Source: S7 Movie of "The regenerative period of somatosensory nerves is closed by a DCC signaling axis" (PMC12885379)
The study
The authors use a laser to cut the centrally-projecting axons of dorsal root ganglion (DRG) neurons, which run from the ganglion into the spinal cord, in living, anaesthetised zebrafish larvae. They image the axons afterwards and test what DCC, cAMP and Rac1 signalling do in their response at different ages.

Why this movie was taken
It belongs to a set comparing growth cone actin under different treatments. The larva is Tg(sox10:Gal4 + myl7:GFP);(UAS:LifeAct-GFP), cut at 3 days post fertilization at one DRG and kept in sp-cAMP, a cAMP agonist (100 µM in 1% DMSO). LifeAct-GFP (shown in grey) labels filamentous actin in DRG cells, including the growth cone; brighter means more signal. Single panel; the methods describe maximum projections of 40 µm z-stacks (1 µm steps), one every 5 min. Filming starts 0.1 h after the cut; the printed clock runs from 00:00:00 to 22:25:00. A red open circle added by the authors marks the growth cone when present. Scale bar 10 µm.

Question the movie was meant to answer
How do the cut axon's growth cone and its actin signal behave over time, and where, with sp-cAMP?

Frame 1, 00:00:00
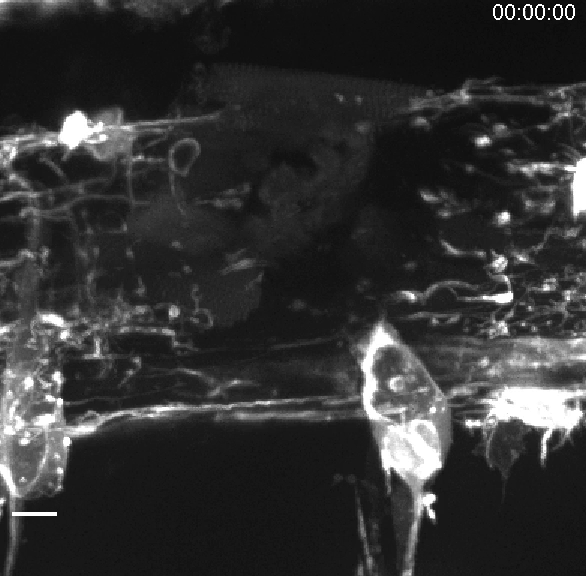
The dorsal root ganglion (DRG) is a small cluster of sensory neurons beside the spinal cord. Each neuron sends a peripheral axon toward skin and other targets and a central axon through the dorsal root entry zone into the cord. In developing zebrafish, other work shows that pioneer DRG growth cones concentrate actin into invasive protrusions to cross that boundary, whereas injured central axons often re-enter poorly. The experiment asks whether a cAMP agonist, which can act through PKA and Rho-family GTPases such as Rac1, changes where a regrowing tip builds and keeps actin.

Just after the cut, the ganglion looks intact but has no evident central projection. LifeAct outlines rounded somata, their cortical actin surrounding darker interiors, and the peripheral process still leaves ventrally. Dorsally the ganglion narrows to an actin-rich point that ends abruptly, probably the proximal stump. No growth cone is marked. The region above it holds few labelled processes compared with the cord on either side, which may reflect laser damage or bleaching, or simply sparse labelling. The sox10 driver also labels other neural crest derivatives and oligodendrocyte-lineage cells, so the curved processes near the tip cannot be assigned to this axon yet.

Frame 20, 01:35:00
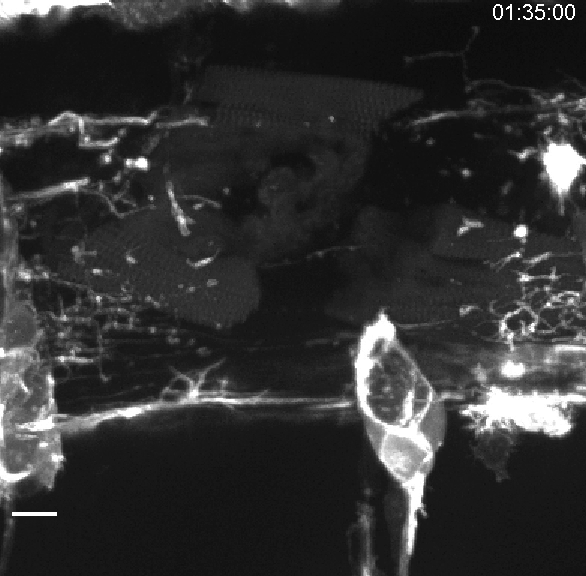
The injured neuron responds at its stump within minutes, but this first outgrowth does not last. By about 15 minutes small rounded protrusions rise from the dorsal apex, and by 50 minutes one has become a bulb about 8 µm wide on a short neck. Its LifeAct signal is at first weaker than in the neck, then brightens along its dorsal rim from about 55 minutes, while a short spike projects from its side until about 65 minutes. Between 65 and 80 minutes the bulb shrinks into its own bright cap and disappears, leaving a compact actin-rich peak that shortens further by 95 minutes.

The smooth, initially dim bulb suggests a retraction bulb or bleb-like swelling more than an organised growth cone, and the authors mark none. Probably the membrane resealed and swelled, a cortical actin shell formed, and actomyosin contraction then drew it back, though shedding between frames is possible. In the same injury model without sp-cAMP, cut axons also draw back to the soma within about an hour before re-extending (PMC6996490), so nothing here yet points to the drug.

The curved processes near the stump also break up or withdraw, consistent with degenerating severed axon or remodelling of other sox10-lineage cells.

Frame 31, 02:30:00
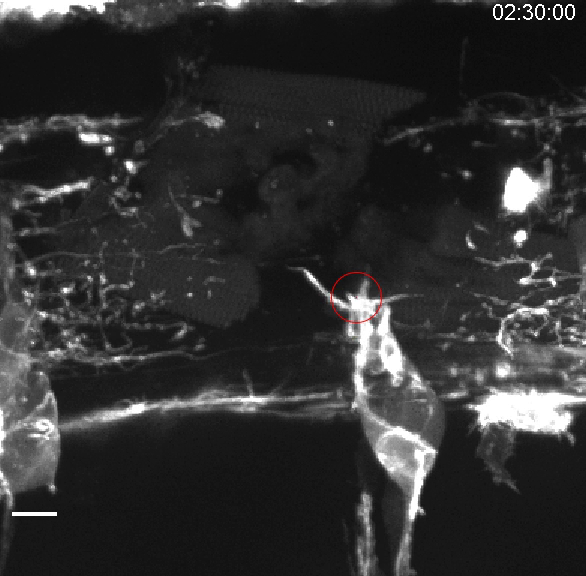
The injured neuron now builds an organised growth cone, about 20 minutes after the stump's first outgrowth had shrunk back. At 1:55 a thin, curved actin-rich process leaves the dorsal apex, the first growth cone the authors mark. It bends along the cord toward the neighbouring ganglion, widens into a lamella-like head by 2:10, and curls into a bright rim around a darker centre by 2:20. By 2:30 a dense actin hub sends out spikes in several directions, one reaching about 14 µm.

Unlike the earlier dim bulb, this tip carries F-actin both in its core and in long protrusions, so it probably combines branched networks with bundled filopodia; LifeAct does not report which GTPase drives them. In developing DRG pioneers, spiky cones are seen before and after cord entry, whereas at the entry zone most filopodia retract and actin fills the centre (PMC6362287), so this form fits exploration. Whether sp-cAMP causes it needs the controls. The hub stays within several micrometres of the ganglion and even shifts back toward the apex, so the cone is probably probing rather than advancing, and entry into the cord cannot be judged from a projection.

Actin also gathers inside the dorsal ganglion, either cortical remodelling or an overlapping labelled cell.

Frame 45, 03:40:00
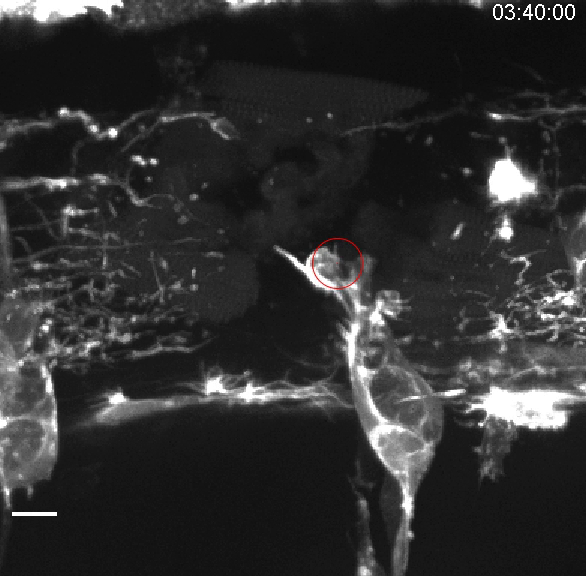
The regrowing axon moves from probing in place to slow advance, keeping its growth cone alive for over an hour. Until about 2:55 the cone stays beside the dorsal apex while its dense actin hub brightens, then breaks up. By 3:05 the actin spreads into a veil-like head, and by 3:40 the head lies roughly 9 µm farther dorsally and toward the neighbouring ganglion, on a longer actin-rich neck.

The long spike persists throughout. It lengthens to more than 20 µm, its tip moving about 8 µm farther out by 3:15 to 3:25 before drawing back slightly, while the head fills in over its base by 3:40. Typical filopodia last minutes, so this one is probably stabilised by adhesion, but its tip is not fixed: it is an exploring process that the cone partly follows. Actin turns over rather than remaining one stable core, and invasion into the cord still cannot be judged.

A second process hooks out of the ganglion's other dorsal flank by 2:55, then shrinks to a small ruffled knob. The actin noted inside that flank probably belonged to it, either another cut axon or a neighbouring sox10-lineage cell.

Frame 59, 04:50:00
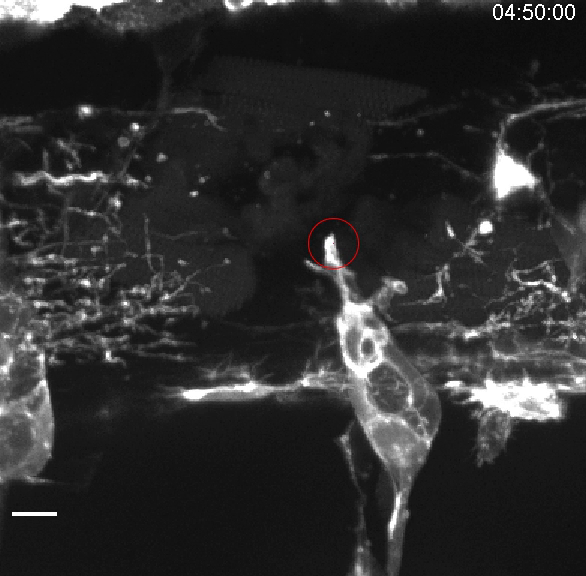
The growth cone gives up its broad, exploratory form and concentrates F-actin into one compact dorsal column, re-aiming the axon while gaining only a few micrometres. Its veil breaks into ruffled lobes by 3:50 and draws together by 4:05. The long spike shortens between 3:50 and 4:15, yet at 4:30 it shoots out again, about 14 µm long, to nearly the same place as before, then shortens over the next 20 minutes to a stub. The cone therefore still tests the old direction, perhaps along remaining adhesions, while it builds in a new one.

From about 4:15 to 4:50 the new column persists and thickens to about 7 µm long, while the neck thins. Actin is therefore probably being polymerised and bundled at the tip. In developing pioneer DRG axons actin concentrations lasting about 40 minutes accompany entry, whereas in injured axons that fail they last about 26 minutes (PMC6996490). This column could be an invasive attempt, but crossing is not shown and sp-cAMP's role needs controls.

The second process ruffles without extending. Changing actin-rimmed ovals in the dorsal ganglion may be cell cortices or vacuoles. Nearby, a bright sox10-lineage cell, perhaps an oligodendrocyte precursor, grows a thick dorsal process.

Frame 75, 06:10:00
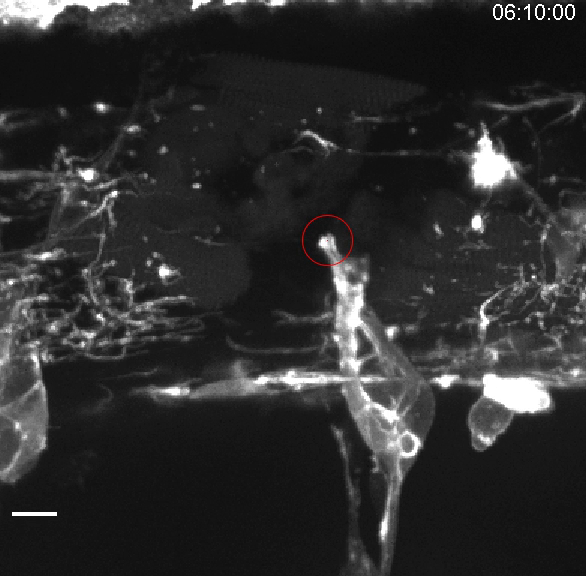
The growth cone dismantles its actin column without gaining ground, so the regrowing axon stalls. The dense column persists until about 5:15, roughly an hour in all, then thins by 5:30, briefly forks at 5:45 and ends as a knob about 3 µm across. The tip stays within a few micrometres of where it was. If the column was an invasive attempt, it produced no visible forward movement; lasting F-actin alone was not enough, perhaps because of weak adhesion, a resisting boundary or missing microtubule support.

Behind the tip, the dorsal ganglion tapers and extends several micrometres up the neck, its oval profiles giving way to a continuous actin-rich strip. Probably a soma or its cortex is being pulled or crawling toward the anchored tip, shortening the free axon. The second process fans out, thins, then settles as a veil beside the neck.

The bright sox10-lineage cell withdraws its dorsal process but extends another about 15 µm into the sparse region above the cut, with a branching tip, consistent with oligodendrocyte-lineage surveillance.

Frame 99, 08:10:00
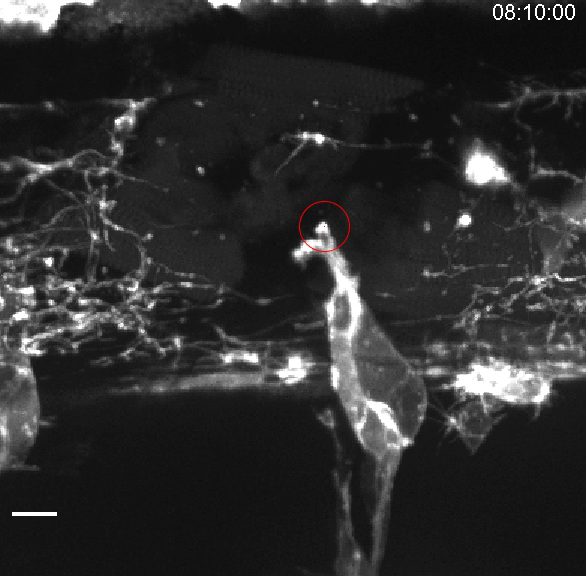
The regrowing axon rebuilds its growth cone and then divides it between two directions, ending the stall with only a small gain. After narrowing to a thin point at 6:30, the tip regains F-actin lobes by 6:50 and a broad ruffled head by 7:10. A side lobe evident by 7:30 becomes a distinct branch, while the main tip reaches about 5 µm farther dorsally by 7:50. By 8:10 that tip has slipped back about 2 µm and the side branch, aimed toward the neighbouring ganglion, is at least as actin-rich. Probably the two sites compete for actin and adhesion; stable entry into the cord is not shown.

The neck thickens with F-actin above a clearer actin-rimmed oval in the dorsal ganglion, favouring a soma or its cortex rather than a transient vacuole. The second process loops at 6:30, then shortens and is lost by about 7:30.

Nearby sox10-lineage cells become spiky and rearrange their processes, so remodelling is not confined to the cut axon.

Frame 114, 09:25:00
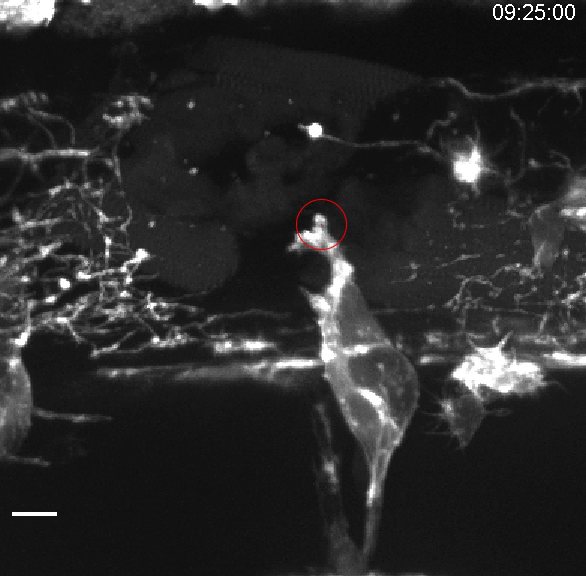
The growth cone stays alive but stalled. It keeps reshaping its actin without advancing, its tip remaining within about 2 µm once tissue drift is allowed for. The forked head fades at 8:35, re-forms as an actin-rimmed loop by 8:50 and ends as a dorsal knob with the side lobe still at its base, so neither direction has won. The neck also sends out a side protrusion on the opposite flank, about 11 µm long at 8:35 and gone by 8:50. Protrusion thus works; probably adhesion, microtubule support or passage through the boundary is limiting.

The ganglion remodels faster. Its dorsal oval shrinks away, weakening my reading of it as a soma. An actin ring about 11 µm wide is present by 8:50 around a dark soma-like profile, pinches into two smaller rimmed profiles at 9:05, and gives way to a transverse band by 9:15. Pinching within ten minutes would suit division of a rounded labelled cell. However, a single dark profile lies where the ringed one was afterwards, so an actin-rich satellite glial cell contracting around or sliding over a soma fits as well.

The sox10-lineage process above the cut loses its branches and ends in a compact bulb.

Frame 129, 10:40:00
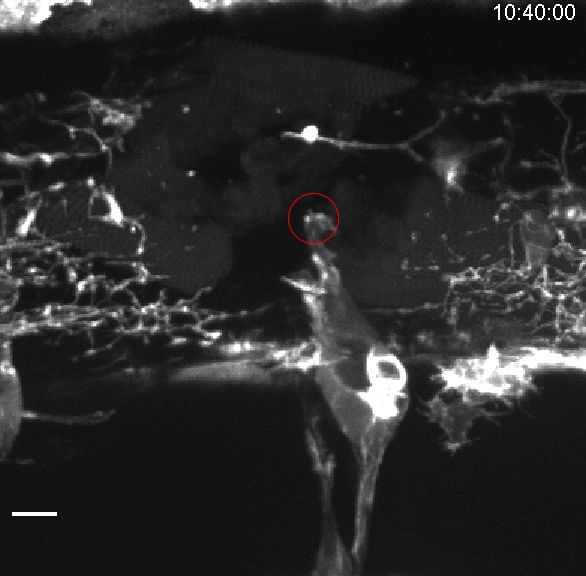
The growth cone loses most of its F-actin without retracting, so the stall becomes a weakening of its actin machinery. It keeps a bright dorsal knob and side lobe until about 10:15. By 10:30 the lobe is gone and the head is small and dim, and by 10:40 it is a thin hooked veil on a barely labelled neck. The tip still lies within about 2 µm of its earlier position, so adhesion probably holds it while actin assembly falls; severing is not evident.

The flank process loops repeatedly, then becomes a straight spike by 10:30.

Inside the ganglion, the transverse band dissolves without clear daughter cells, weakening division. Then a nested actin ring appears at one soma's edge by 10:30 and, ten minutes later, is an intense ring about 8 µm wide above a dense mass. A phagocytic cup or glial engulfment seems likely, though cell rounding or death is possible. Its coincidence with the tip's dimming does not establish a link.

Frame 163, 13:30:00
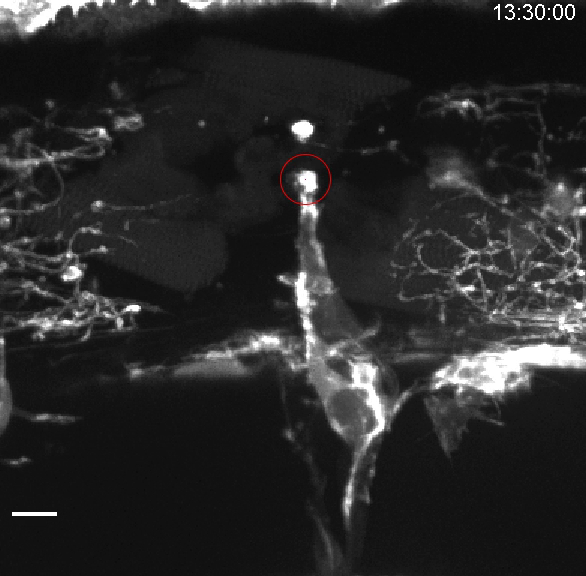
The growth cone resumes its advance before its F-actin recovers, so its earlier weakening was a temporary lull rather than the start of collapse. The tip climbs about 7 µm dorsally between 10:55 and 11:35 while its total LifeAct stays mostly near the low level of 10:40, brightening only briefly around 11:15. It then slips back about 3 µm by noon, and only then does the head refill, to about three times the 10:40 signal by 12:10. A faint spike leads a bright core at 12:35, and the core becomes a column by 13:00 and a dense knob by 13:30, about 2 µm beyond the 11:35 position. A large store of F-actin is therefore not needed for advance here; probably thin protrusion and new adhesion carry the tip forward, and actin accumulates when it pauses. Entry into the cord and an effect of sp-cAMP remain unproven.

Behind it, the shaft thickens and an actin-rich strip runs along one edge back to the ganglion, perhaps axonal cortex or an accompanying cell.

The ganglion's intense ring is gone by 11:10. Several rings appear by 12:05, then a crescent cups one soma at 13:00 and actin stretches down the peripheral process. This favours an actin-rich cell, possibly satellite glia, moving around neurons over one-off engulfment.

The sox10-lineage process ahead thins and largely disappears, leaving its bright bulb.

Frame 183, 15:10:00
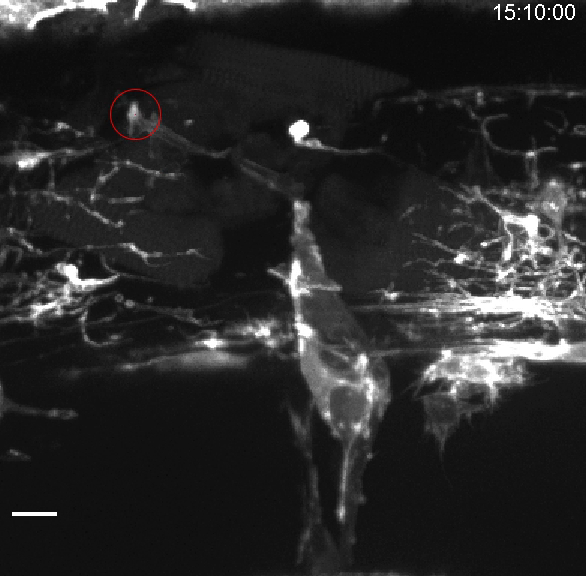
The regrowing axon ends its long stall by turning almost perpendicular and running fast, so its tip lies about 40 µm from its 13:30 position. By 13:45 the dense apical knob has given way to a thin process leading some 18 µm along the cord, a pace of roughly 70 µm per hour. The cone moves another 8 µm by 14:05, probes with lobes and loops and slips back slightly until 14:35, then gains about 14 µm by 14:55 before rising a few micrometres more.

The cone's LifeAct falls to about a fifth within five minutes of leaving the stall, then condenses brightly around 13:55 to 14:00 while it is still moving, and spreads thin again from 14:30. The cap left at the bend fades almost completely by 15:05. Probably the stalled knob is dismantled once the tip escapes, and F-actin is rebuilt briefly along the way; a deeper path could add to the dimming. In developing DRG axons, boundary crossing is followed by longitudinal growth, so entry is plausible; growth over the cord surface would look the same here. sp-cAMP's role still needs controls.

The ganglion's crescent condenses into a dense spot, then dims. Nearby, a compact sox10-lineage cell moves about 14 µm between 14:35 and 14:55, along the cord away from the axon and ventrally, then spreads processes, resembling a migrating oligodendrocyte precursor.

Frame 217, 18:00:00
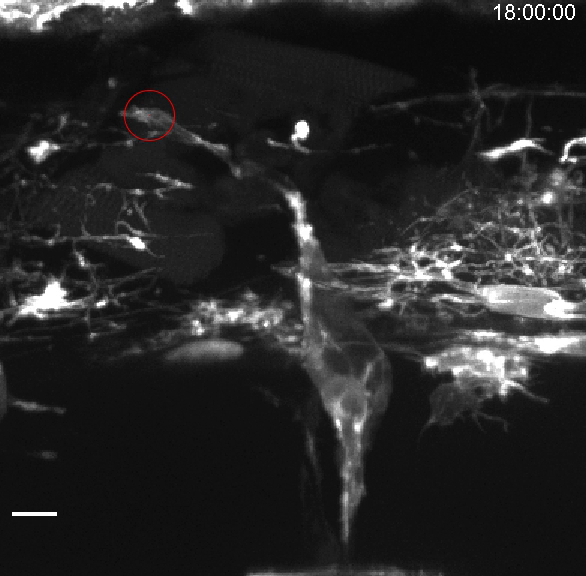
The regrowing axon fails to hold its fast gain: its growth cone falls back about 15 µm along the same path, then recovers almost all of it. Retreat is steady from 15:10 to 16:05 and slows by 16:35, when F-actin is packed into a bright bar about 7 µm long. The link to the shaft is dim at one fixed place whichever way the cone moves, so it is probably a narrow or shadowed stretch rather than a break. By 17:05 the cone has re-extended about 14 µm as thin lobes, then holds near its earlier farthest point to 18:00. Between about 17:00 and 17:20 a sox10-lineage process from the neighbouring segment overlaps its leading edge, so contact there could help stop it, though a projection cannot prove touching. Probably adhesion slipped and actomyosin contraction compacted the cone, before protrusion reopened a route it had already explored. The retreat weakens the idea of an easy path or secure cord entry, and sp-cAMP's role is still untested here.

Dense actin is absent from the bend until about 17:00, then returns from 17:15 as the cone settles, perhaps where the held axon bears tension.

In the ganglion, actin rims shift around rounded somata and the peripheral process thickens. Nearby sox10-lineage processes realign along the cord toward the axon's neck, and an elongated cell body appears among them by 17:05, perhaps a migrating or differentiating oligodendrocyte-lineage cell.

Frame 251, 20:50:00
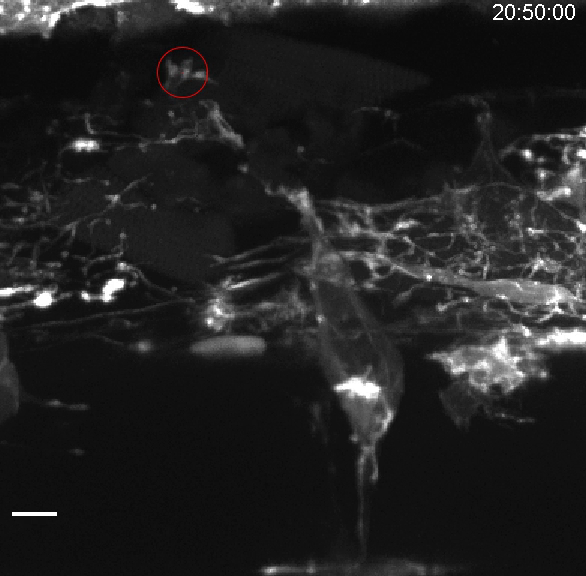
The regrowing axon gives up its path along the cord and turns dorsally. The growth cone ruffles near its farthest point until about 19:25. By 19:55 an actin-rich dorsal branch appears beside the older tip, spreads into a fan at 20:20 and becomes a lobed head about 9 µm farther dorsal by 20:50. Probably the axon turned by stabilising a new protrusion while the older one lost support. A thin link joins the distal axon to the bend at 19:55 and 20:15, so the axon is probably continuous, although the link is barely labelled by 20:50. Cord entry cannot be confirmed.

The dense actin at the bend is strongest around 18:15 to 19:00, fluctuates until about 20:30 and is largely gone by 20:45, possibly as the supporting axon or a wrapping cell reorganises. In the ganglion, actin gathers ventrally by 19:25 and forms an intense transverse band by 20:50 as the peripheral process thins, again suggesting a mobile or contracting cell, perhaps satellite glia.

A nearby sox10-lineage cell extends a tapering process whose branches reach and overlap the axon's neck. Oligodendrocyte-lineage cells that associate with DRG axons are known from uninjured larvae (PMC9207214), so this could be such a cell, but its identity is not shown. The bright bulb above the cut dims by 19:25 and is only a faint dot by 20:20.

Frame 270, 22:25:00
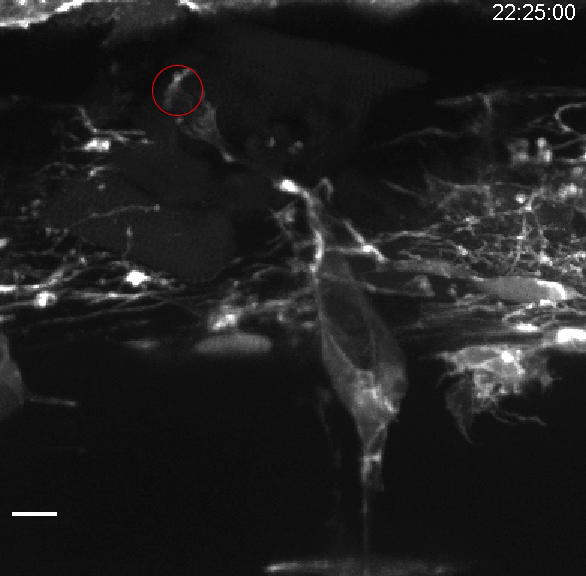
The regrowing axon keeps about half of its dorsal gain but adds nothing further, ending the movie with a living, stalled growth cone. Its tip wanders within about 7 µm while the head becomes a curved rim at 21:05, a thin spike at 21:40, a ruffled star at 21:55 and a slender bar by 22:25, about 5 µm dorsal of its level before the turn. Actin turnover therefore continues without sustained forward traction.

A thin link joins the bend to the flared distal axon repeatedly, most clearly from 21:50 to 22:25, which supports one continuous axon. Dense actin also returns at the bend by 21:00, so its fading was temporary.

In the ganglion, the transverse band disperses by 21:05 and another patch appears at the peripheral process by 21:55, consistent with mobile satellite glia or cortical contraction. The neighbouring sox10-lineage cell caps its far pole with actin, possibly contracting its rear, but barely moves.

Overall, the axon remains exploratory for 20 hours. In earlier work with DMSO-treated larvae, injured axons retracted to the soma after failing at the entry zone (PMC6996490); this one did not, but cord entry is unproven and one larva cannot credit sp-cAMP.

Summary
A cut DRG neuron regrows by assembling F-actin at its stump and converting protrusion into traction. Here protrusion rarely stopped, but lasting advance was intermittent. A bulb swelled at the stump by 0:50 and was gone by 1:20. An organised growth cone appeared at 1:55, advanced slowly to 3:40, then gathered actin into a dorsal column (4:15 to about 5:15) that gained little ground. The cone split, re-formed and stalled until about 10:40, when it lost more than half of its F-actin without retracting. It climbed about 7 µm by 11:35 while still dim, slipped back slightly, and only then refilled with actin (12:10). After 13:30 the axon turned and ran along the cord axis, its tip reaching about 40 µm away by 15:10 as the actin cap at the bend faded. It retreated about 15 µm by 16:35, re-extended by 17:05, and branched dorsally from 19:55. At 22:25 the cone was still changing shape, keeping about half of that last dorsal gain. Adhesion, resistance or contact with other processes probably limited it more than actin assembly.

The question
The movie answers partly. In sp-cAMP, the growth cone persists for about 20 hours, repeatedly rebuilding F-actin first near the ganglion apex (1:55 to 13:30), then at a distant tip (13:45 to 22:25), where its typical LifeAct signal is less than half as strong. Actin forms spikes, veils, columns and knobs. One column lasts about an hour, longer than the roughly 26 minutes reported for failing injured axons (PMC6996490), yet brings no advance. The 3:40, 9:25, 15:10 and 22:25 frames show the change of place. In the paper's single DMSO movie the cone climbs about 36 µm by 11:25, then slides back to about half of that; in its single rp-cAMP movie the cone climbs about 39 µm dorsally and holds, without a run along the cord. The sp-cAMP axon thus went farther and did not retract to the soma, but single larvae cannot show what the drug caused. Entry into the cord is not established, because a maximum projection without a boundary marker cannot separate growth inside from growth over it.

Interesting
1. The amount of F-actin does not predict advance. Compact columns and knobs accompany stalls (4:50, 13:30), but a broad bright cone advances at 3:05 to 3:40, a bright one is moving at 13:55, and a dim one both stalls (10:40) and climbs (11:25). Arrangement and adhesion may matter more than quantity. Confidence is moderate, as depth and gradual bleaching affect brightness. Test by imaging LifeAct with a membrane, an adhesion and a glial-boundary marker, then ablating the boundary locally.

2. The axon retreats after 15:10, then by 17:05 re-extends along nearly the same path; earlier, a withdrawn spike regrew at 4:30 to its old position. Residual adhesions, a thin surviving membrane link or a permissive tissue track could guide both. The retracing is clear; the mechanism is uncertain. Test with membrane and microtubule markers, and by cutting or disrupting the vacated track.

3. The ganglion stretches dorsally along the neck (by 6:10, stronger at 15:10), while actin rings and bands come and go inside it, one ring pinching in two at 9:05. Somata may be pulled by the anchored axon, satellite glia may be moving around them, or a cell may have divided. Confidence is high for remodelling, low for cell identity. Test with separate neuronal and glial reporters, nuclear tracking, and uncut and untreated controls.

